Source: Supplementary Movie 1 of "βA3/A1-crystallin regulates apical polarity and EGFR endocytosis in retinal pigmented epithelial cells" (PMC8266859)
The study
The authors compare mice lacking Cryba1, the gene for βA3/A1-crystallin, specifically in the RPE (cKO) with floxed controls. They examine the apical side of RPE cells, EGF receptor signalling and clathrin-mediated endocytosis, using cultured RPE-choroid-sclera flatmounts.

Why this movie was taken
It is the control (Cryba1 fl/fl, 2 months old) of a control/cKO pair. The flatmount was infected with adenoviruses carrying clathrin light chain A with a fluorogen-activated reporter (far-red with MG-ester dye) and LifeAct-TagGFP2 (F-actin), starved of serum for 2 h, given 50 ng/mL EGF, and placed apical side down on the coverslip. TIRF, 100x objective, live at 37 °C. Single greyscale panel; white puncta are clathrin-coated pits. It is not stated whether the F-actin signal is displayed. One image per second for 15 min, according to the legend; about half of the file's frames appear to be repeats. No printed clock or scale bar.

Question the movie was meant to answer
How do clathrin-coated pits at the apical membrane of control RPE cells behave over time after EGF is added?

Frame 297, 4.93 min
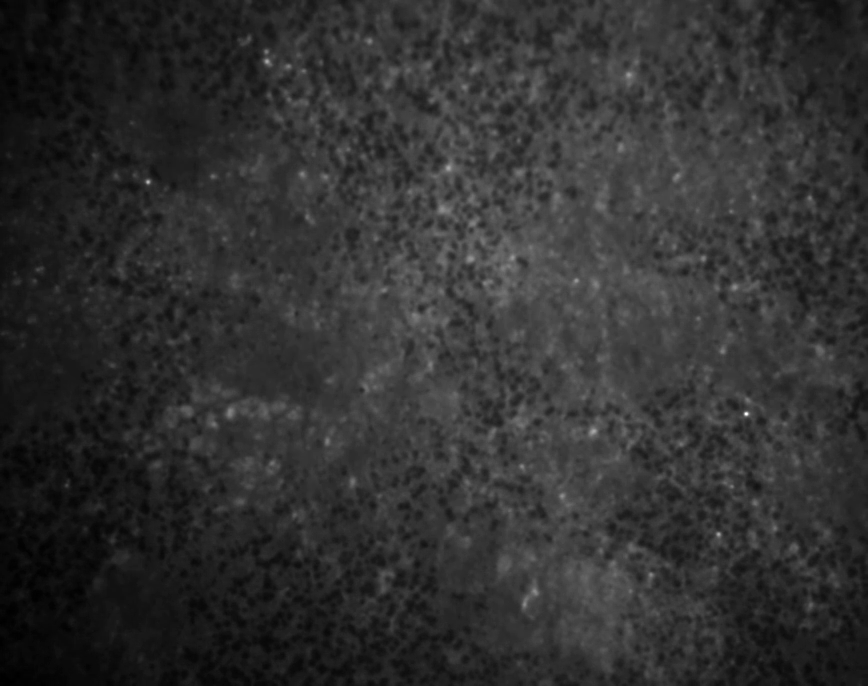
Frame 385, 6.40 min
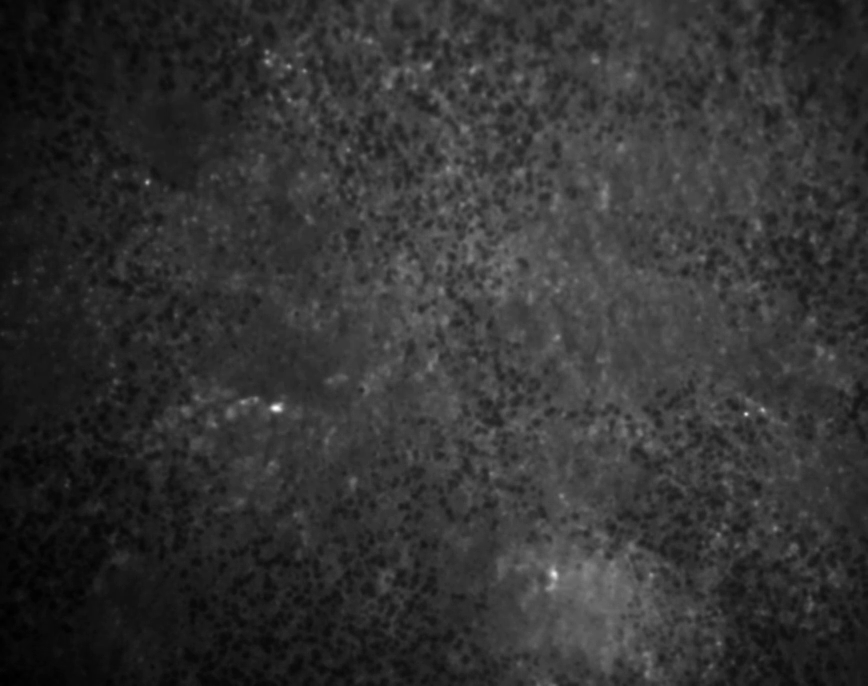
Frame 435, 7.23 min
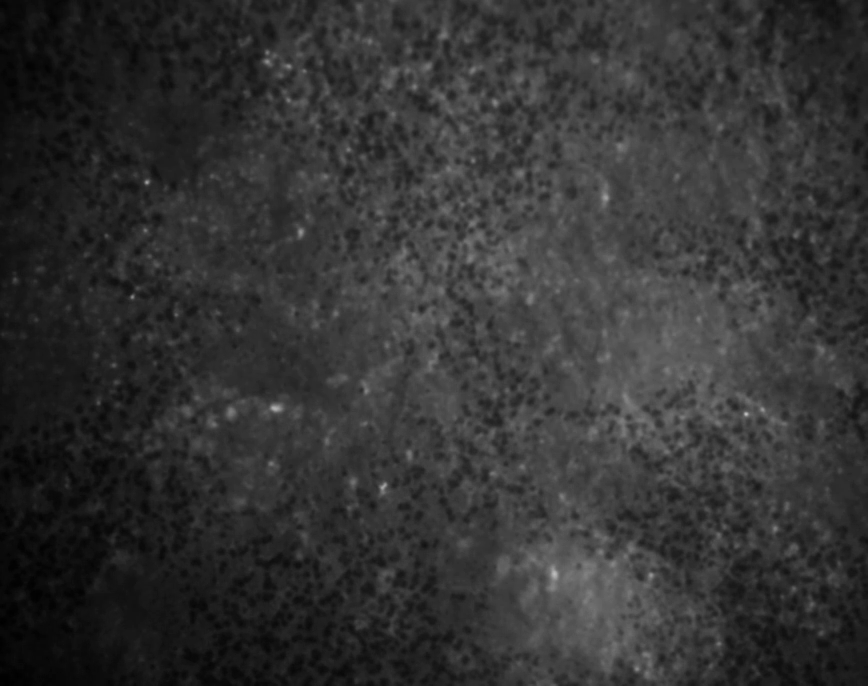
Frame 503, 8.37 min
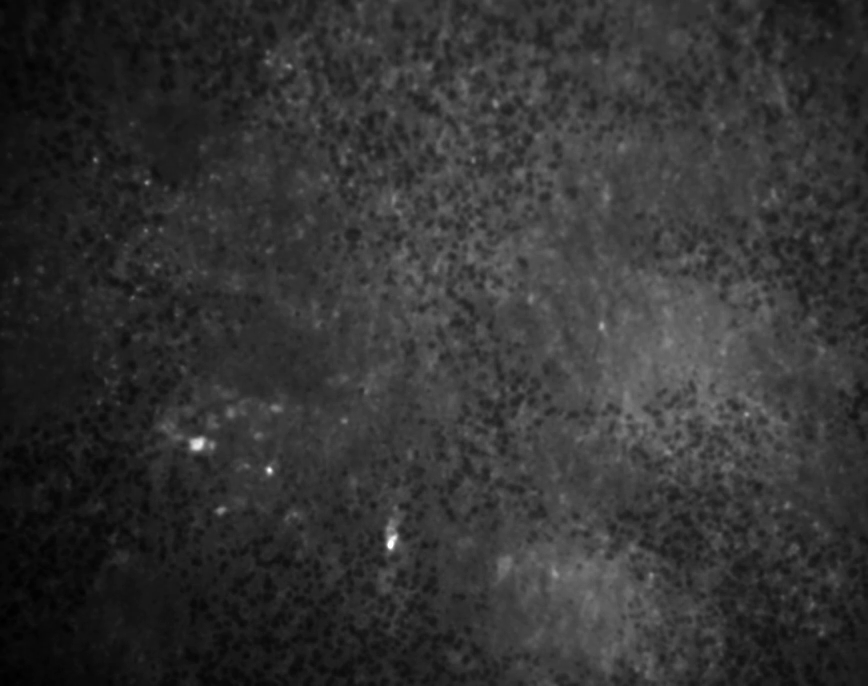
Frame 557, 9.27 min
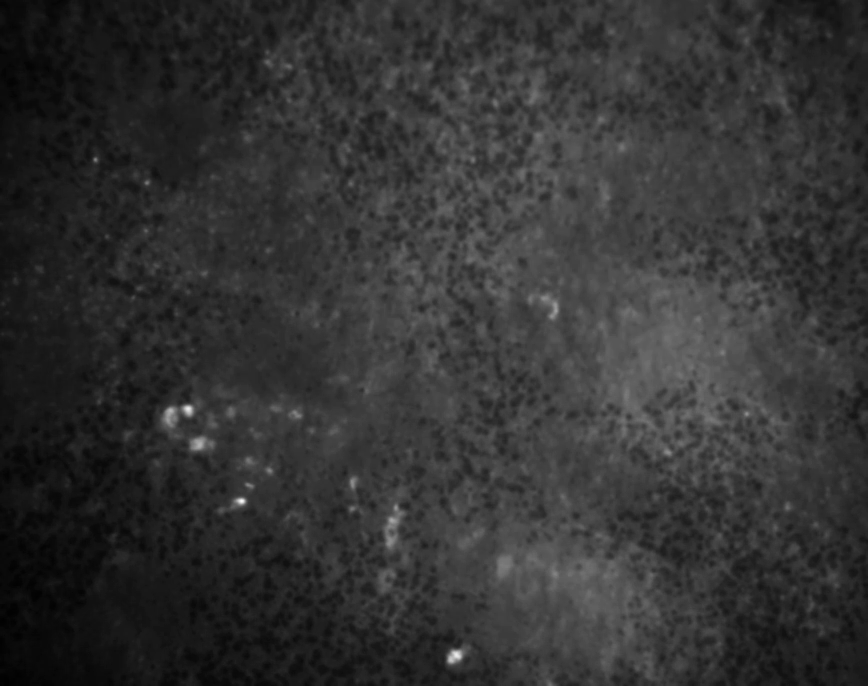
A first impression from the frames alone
The visible population shifts from many small puncta to few large, abruptly lit bodies. Seen: from about 4.8 min, bodies, arcs and chains much larger than single puncta light up within seconds, one by one, and mostly fade in place, while small puncta become sparse. The start precedes the slight field softening at about 8.3 min, so focus alone does not create them. Known: single pits usually assemble over tens of seconds. Inference: delayed EGF-driven macropinocytic cups or ruffles, clathrin-bearing endosomes, clusters of plaques, folds touching the glass, or light-induced damage beside absorbing melanosomes are all possible. The background describes only pits.

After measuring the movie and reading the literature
Large bright bodies pop up, then fade
In one film of living pigment cells from a mouse eye, 54 large bright bodies appear, mostly within seconds, from about 4.5 minutes and then fade in place; the paper plots them as ordinary clathrin pits, and their cause, whether material shifting into view or a cell response, is untested.

What cannot be tested comes first. With one greyscale channel, no no-EGF control, no laser-dose series and no second long control movie, the cause of these bodies is open, and the test for a single bleaching rate came out mixed.

The bodies themselves are real. In this one control field, 54 large sudden onsets were counted, none before frame 267. Of these, 41 of 54 rise within 12 s, and 43 of 47 testable ones keep their pattern while fading. They are about 1-2 um across by the Fig. 5b scale bar, some of them arcs or branching lines. The cKO movie, outside its stage jumps, has 0 by the same criteria; one field each cannot show a genotype effect.

The described shift from small to large is only partly right. Small puncta fall from 317 to 112 in the first three minutes, before any large body lights up, and fall again when the field softens near frame 490. Large objects also exist at frame 1. Two separate processes overlap; nothing shows small puncta becoming large bodies. Softening did not start the bodies, since 15 of 54 precede frame 481, although another 15 cluster around it.

My preferred reading, at about 45%, is that the compressed apical surface bulges or shifts, bringing less-bleached labelled material into the lit layer. Large bodies fade at a rate not distinguishable from frame-1 puncta (40 vs 46 s, p=0.10), and nearby melanosome texture shifts slightly. The tissue is pressed on the glass by a plunger. Against it, later small puncta fade faster (18 s), early large bodies fade faster than late ones (26 vs 48 s), fading does not follow an illumination proxy, and late cKO bodies brighten rather than bleach. Bleaching therefore cannot be the whole account.

Light damage, EGF-driven cups and endosome clusters remain possible at about 15% each. Only 6 of 54 bodies start at dark sites, and none of the measures showed closure or marked travel. Plaques and giant coated pits, the nearest published large clathrin structures I opened, live long or grow slowly.

The source paper already plots these events: Fig. 5b uses this field and its kymograph shows the same sharp-fronted, fading streaks, presented as coated pits. What is left is a caution that control durations in Fig. 5d might mix in such bodies and fading; I have not shown that they do. Fig. 5g, from fixed tissue, does not depend on bleaching within this movie.

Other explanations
1. Light-induced organelle damage exposing or gathering dye-binding material, 15%. For: delay, absorbing granules. Against: only 6 of 54 start at locally dark sites, 38 of 54 at sites brighter than the local median. Needs a dose series: not available.
2. EGF-driven cups or ruffles carrying clathrin, 15%. For: size, arcs, EGF present; EGF causes ruffles and macropinosomes in A431 cells. Against: bodies do not close, shrink or travel. Needs actin, dextran and no-EGF controls: not available.
3. Clathrin-bearing endosome clusters docking and partly leaving, 15%. For: size, unequal decay times. Against: pattern held in 43 of 47 and little travel. Needs endosome markers.
4. Plaques or giant coated pits, 5%. Against: plaques last 271+/-141 s, giant pits assemble more slowly than ordinary pits; here the rise is about 8 s.
5. Whole-field focus change alone, 5%. Against: 15 of 54 onsets precede the contrast drop.
Autofluorescence is disfavoured by the authors' no-dye confocal image, not tested in TIRF.

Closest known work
PMC8266859 (opened): nearest; same data, plotted in Fig. 5b. What is left: separating the large late class, its onset times and its fading, with cause unknown.
PMC2731173 (opened passages): clathrin pits (~62 s) and plaques (271 s) in TIRF/spinning disk; differs by slow growth or long life.
PMC9532848 (opened passages): giant coated pits up to 0.5 um on fly epidermis under tension; clathrin-rich and large, but slow to grow and split.
PMC9012786 (opened passages): EGF ruffles and macropinosomes in A431; no clathrin bodies in passages read.
PMC11672324 (abstract only): clathrin endocytosis after membrane wounding. PMC9956269 (abstract only): iodinated malachite green as photosensitiser, a different dye.

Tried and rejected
A single bleaching clock for all bodies: rejected, later small puncta fade faster (18 vs 46 s) and early large bodies faster than late (26 vs 48 s). Decay vs local illumination: none. Haze brightening before events: p=0.39. Spread between neighbours: 17% vs 15% shuffled, p=0.25, so propagation along the chain is unsupported. Start on dark granules: 6 of 54. First annulus test (0.892 vs 0.942) may include the bodies' own glow; masked effect is far smaller. Movies 5/6 detector uninformative. Raw cKO count of 128 is mostly jumps near frames 705-711 and 781-791. An earlier draft of this report said 18 large onsets preceded frame 481; the count is 15.

